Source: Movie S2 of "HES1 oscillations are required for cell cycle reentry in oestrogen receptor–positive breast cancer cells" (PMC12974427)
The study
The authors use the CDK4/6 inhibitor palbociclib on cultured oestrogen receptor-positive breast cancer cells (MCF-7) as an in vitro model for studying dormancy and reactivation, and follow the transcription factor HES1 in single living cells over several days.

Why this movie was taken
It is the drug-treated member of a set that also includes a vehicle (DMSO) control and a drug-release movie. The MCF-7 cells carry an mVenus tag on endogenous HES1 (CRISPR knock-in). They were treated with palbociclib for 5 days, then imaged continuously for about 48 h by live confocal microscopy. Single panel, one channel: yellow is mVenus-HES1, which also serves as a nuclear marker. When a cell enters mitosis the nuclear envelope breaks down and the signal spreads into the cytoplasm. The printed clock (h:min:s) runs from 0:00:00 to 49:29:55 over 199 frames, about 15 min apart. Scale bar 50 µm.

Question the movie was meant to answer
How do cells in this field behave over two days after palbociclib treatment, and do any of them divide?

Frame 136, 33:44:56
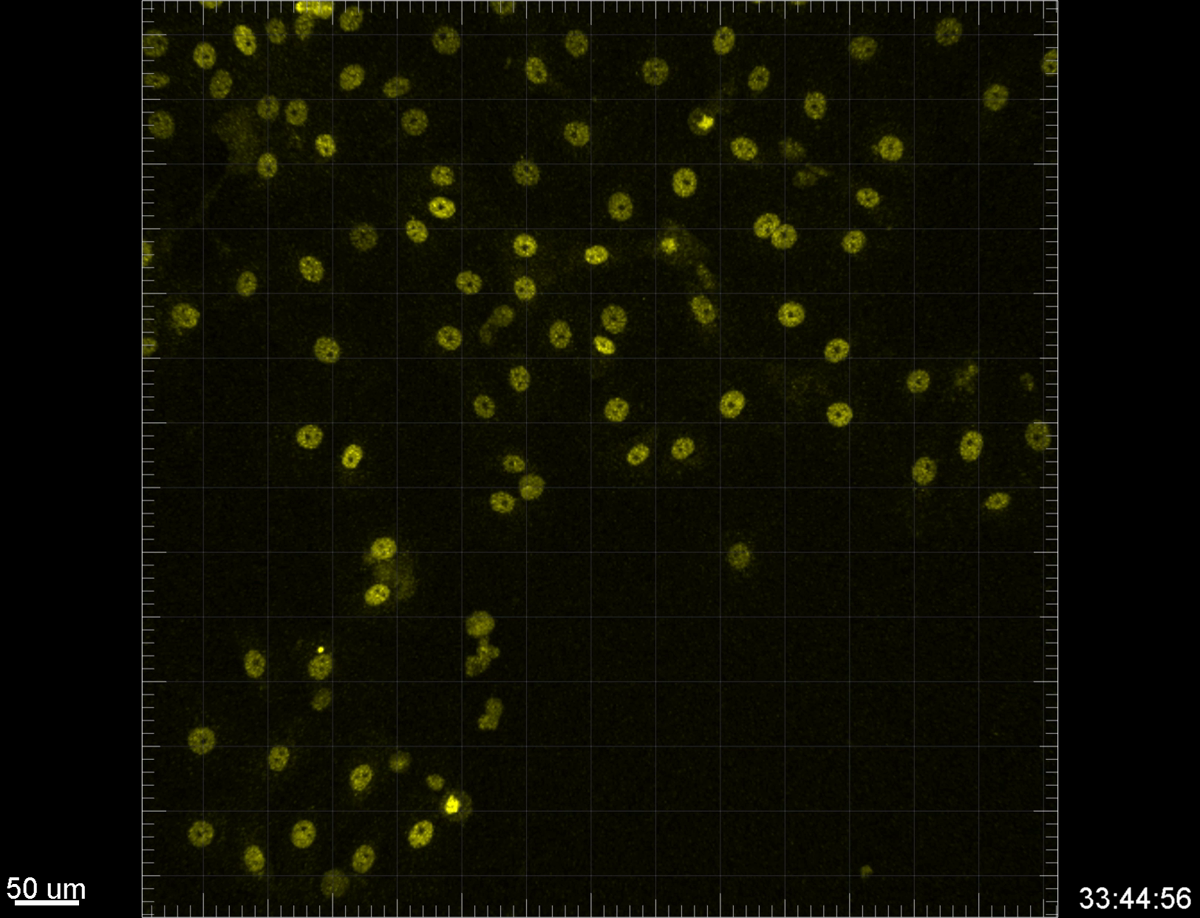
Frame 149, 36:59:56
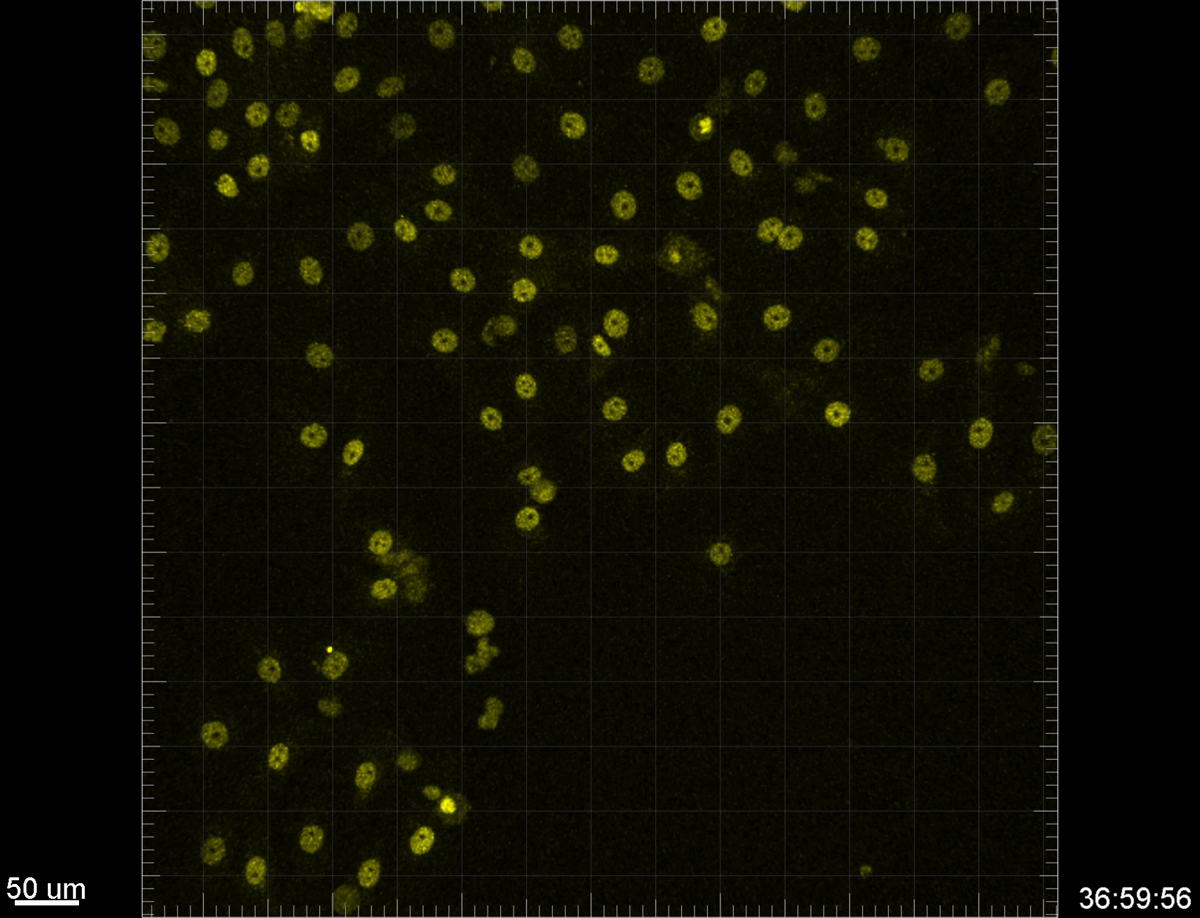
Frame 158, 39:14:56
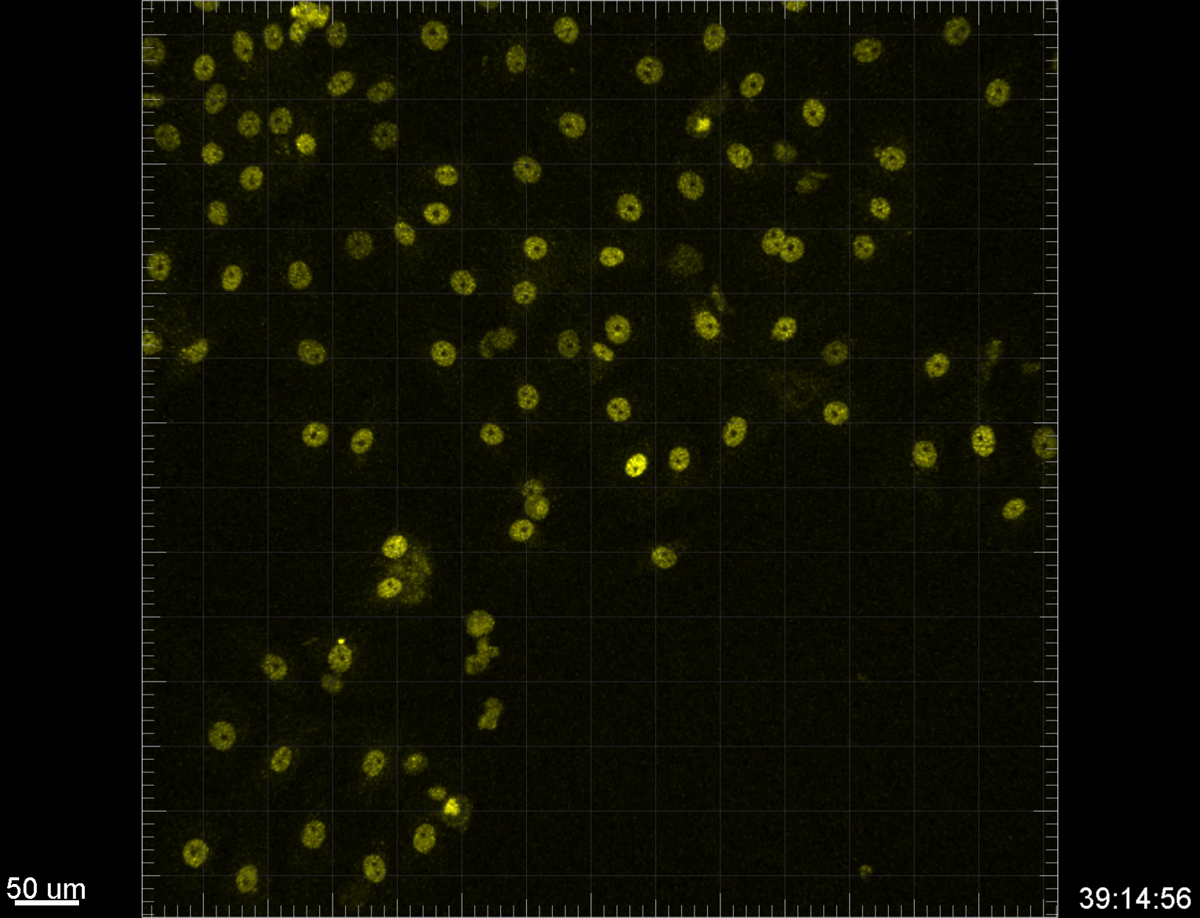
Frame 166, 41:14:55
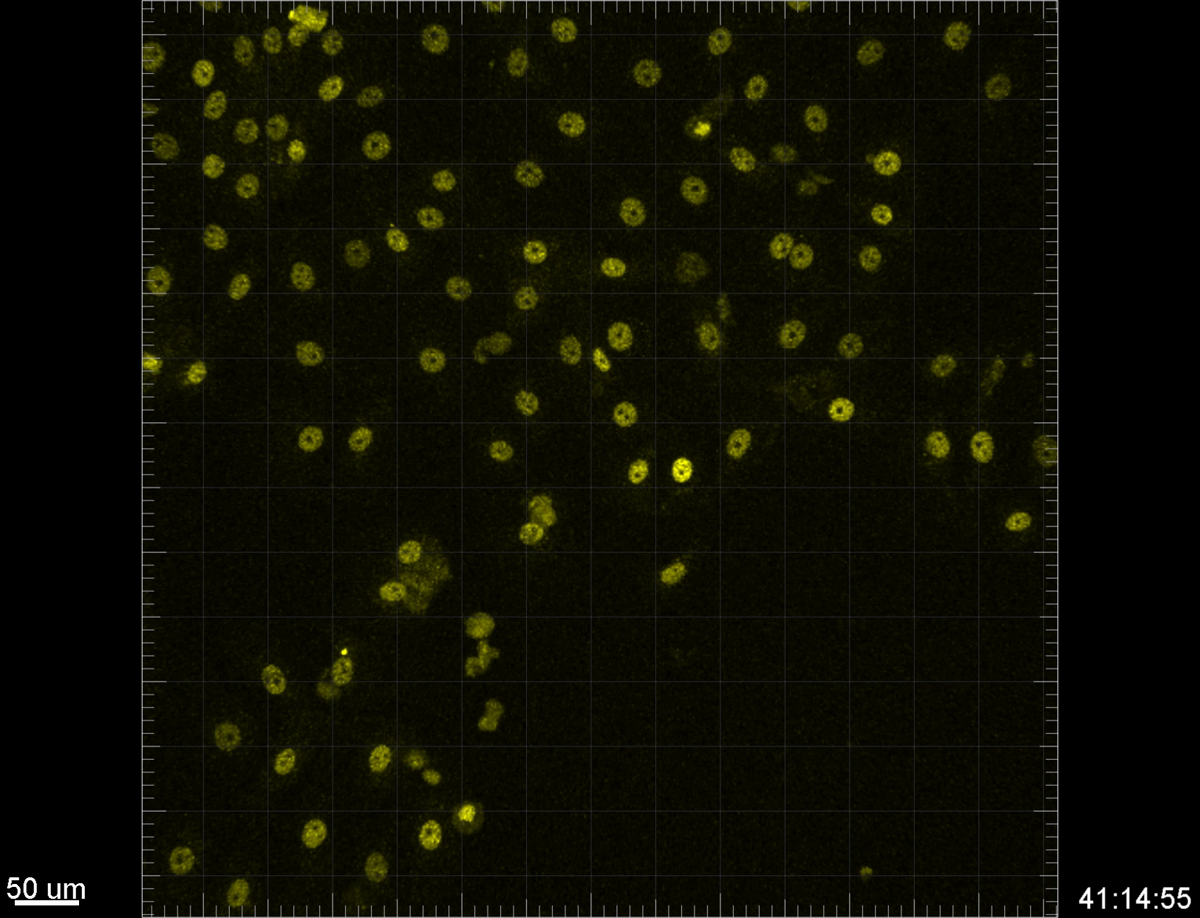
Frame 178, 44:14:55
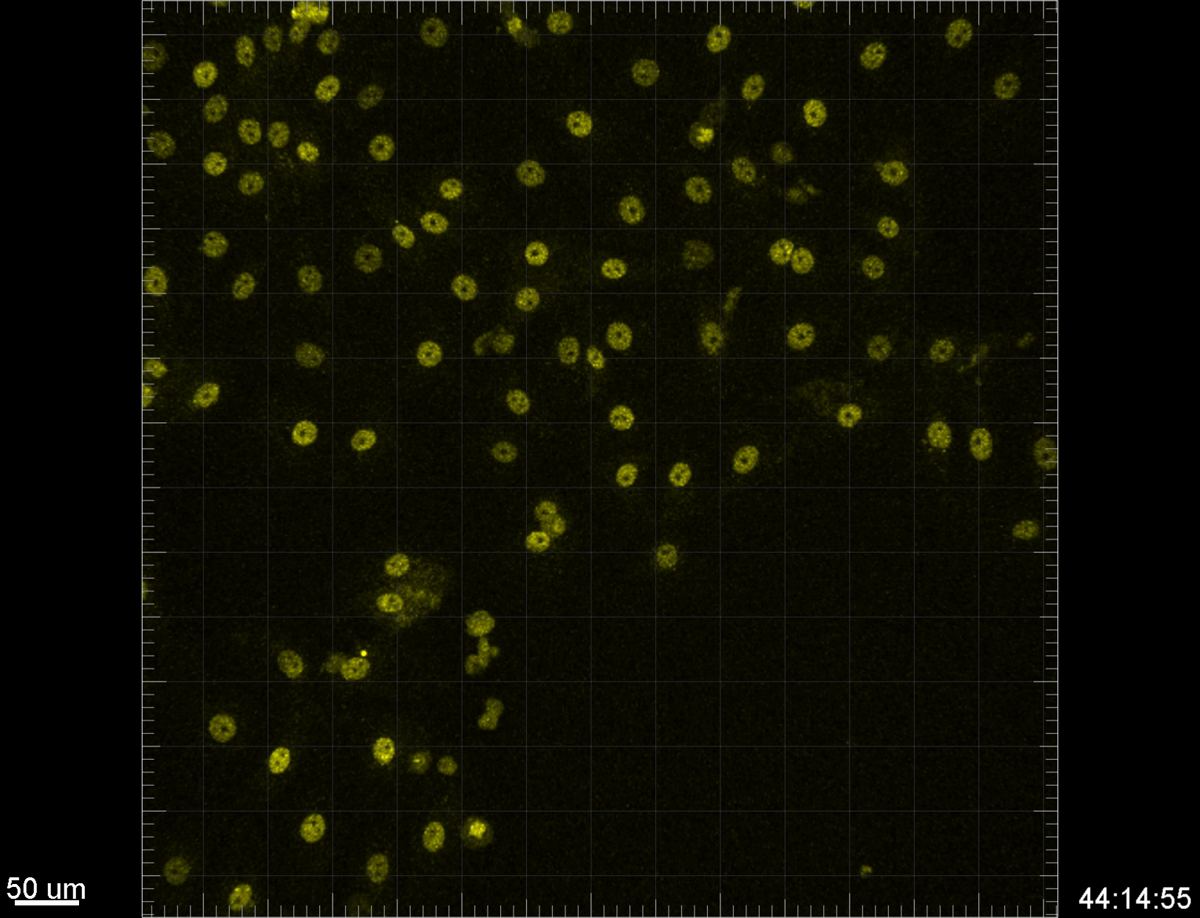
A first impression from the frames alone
A collapsed nucleus is replaced by one smooth, rounded nucleus-like body that lasts to the end: possible mitotic slippage or nuclear rupture and repair. The frames show an ordinary textured nucleus at 30:59 become a bright ragged core inside a wide diffuse mVenus-HES1 halo. The core is lost near 37:15, and by 38:00 one dim, round, evenly labelled body of about nuclear size takes its place. It stays single for the remaining 11 h or so. The notes favoured death, but a dying remnant would usually fragment or shrink. Bounded signal returning at nuclear size also fits a cell that entered mitosis, failed to divide and rebuilt one nucleus, or one whose envelope ruptured and resealed. If it slipped out of mitosis, counting daughters understates escape from palbociclib. The identity is inference, because a bright condensed core is not typical of HES1 released at envelope breakdown.

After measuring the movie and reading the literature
Apparent rebuilt nucleus probably follows a cell's death
A drug-treated breast cancer cell shrivels its nucleus, loses three quarters of its fluorescence within one 15-minute frame and leaves a dim round body; three of seven other cells with sudden losses in the same movie also had a shrunken core in a halo and lost their signal outright, so death is more likely than a failed division, although no death dye or DNA marker was used.

What cannot be tested comes first: the movie has no death dye, DNA marker or z-stack, so death and the identity of the late body are inferences from one reporter.

The sequence itself is real. One palbociclib-treated MCF-7 nucleus brightens and shrinks to a ragged core from frame 126 to 133, with a granular mVenus-HES1 halo filling the cell. About four hours later, between frames 149 and 150, core and halo disappear together: 75-84% of the signal is lost in every aperture, while the field is unchanged. Within an hour a dim round body stands a few pixels away. It remains single, shrinks slightly and brightens to frame 199.

Is this a mitosis that slipped? Two of two control mitoses look different. In the same movie, (232,165) becomes an even cloud, loses only 12% in a wide aperture, and yields two daughters. A DMSO cell becomes a uniform disc at about 80% signal and splits. The central aperture alone does not discriminate: that mitosis loses 79% there, against the target's 84%.

Is the target alone? I compared seven other sudden losses in the movie. Six of seven lose signal that does not reappear nearby; four of seven show a compact core and halo by eye; three of seven, at 784, 464 and 372, show both. Only two of seven leave a dim roundish body that brightens, one trackable only to frame 114 and one touching a neighbour. The other five leave diffuse, irregular or no residue. So condensation followed by abrupt loss recurs; the round late body is only weakly repeated.

Death with rupture or detachment fits best (about 82%). The body may be the cell's remnant, since the authors list nuclear shrinkage and autofluorescence among death criteria, or another nucleus uncovered beneath it in a maximum projection. Its texture and drift favour a living nucleus; no such nucleus was visible beforehand.

I cannot say whether these events depend on the drug. The DMSO movie gave no clear case in 12 hits, but the detector found only 15 of 60 spiked copies there; the release movie gave one possible case with an uncalibrated scan.

The paper reports about 12% death under palbociclib by flow cytometry and plots dividing cells separately, but not this event in what I viewed. Late release of cell contents in secondary necrosis is known; published slippage in T47D follows mitoses of 10-35 h. Nothing measured here supports undercounted escape.

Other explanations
1. Another cell's nucleus uncovered or moved in (about 27%, compatible with death). For: maximum projection of a ~40 um stack; gain of texture and drift; 5 of 7 other losses leave no round body; at (292,256) a bright mobile body leaves beside a pre-existing dim nucleus. Against: no dim nucleus seen at the site before frame 128 and none sliding in laterally.
2. Mitotic slippage (about 5%). For: single body to the end. Against: 2 of 2 control mitoses are even, coreless and keep most signal; the target loses 75% in R=45 versus 12%. No DNA content, so not excluded.
3. Nuclear envelope rupture and repair in a living cell (about 8%). For: halo starts with a nucleus present; late brightening, texture and drift. Against: core and halo vanish together instead of signal returning.
4. Loss by rapid degradation or change of height with the cell alive (about 3%). Against: total fairly stable for about 4 h, then lost within 15 min; neighbours unchanged.
5. Imaging artefact (about 2%): field mean and registration flat.
Apoptosis with secondary necrosis, other lytic death and detachment cannot be separated.

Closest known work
Nearest opened: PMC12974427 (source) reports a small amount of death under palbociclib in this line, by Annexin/Zombie flow cytometry. What is left as new is only a single-cell description of reporter loss in this movie.
PMC8720079 (opened, passages): in L929 secondary necrosis, preloaded dextran is lost significantly only once cells are SYTOX Blue positive. Same principle of late release; different cell, stimulus and probe, and our case has no dye.
PMC12871375 (opened, passages): T47D under talazoparib slip after mitoses of 10-35 h and re-form one nucleus; MCF-7 polyploidy there is mainly endocycling. Same end picture as the first reader proposed; different drug and no condensed reporter core described in the passages read.
PMC8922273 (opened, passages): MCF-7 damage and micronuclei after palbociclib washout; our movie has no washout.
PMC5752838, PMC13631255: search abstracts only, not opened.

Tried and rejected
Global artefact: field mean and registration flat. Lateral entry of a dim nucleus: not seen; axial hiding not excluded. Central-aperture loss as the death test: rejected, because the control mitosis also loses 79% in R=14; wide apertures used instead. Loss detectors: the first was dominated by moving cells; the second missed (804,146) and recovered only 2/40 and 1/40 spikes in S2 and S1; the third recovered 11/60 in S2 and 15/60 in S1, flagging 1/60 and 3/60 spiked real mitoses, and gave 16 S2 hits of which 8 are the target and the seven others, and most of the rest mobile bodies. Counts are minimums and were selected by sudden loss, so they are not rates. Residue tracks at 464 and 804 jumped to neighbours, an early 488 track locked onto the adjacent body, and an early 490 series fell beside it: all discarded. The hand-placed 784 series to frame 132 is cut at frame 114, where identity becomes uncertain. S4 not scored.

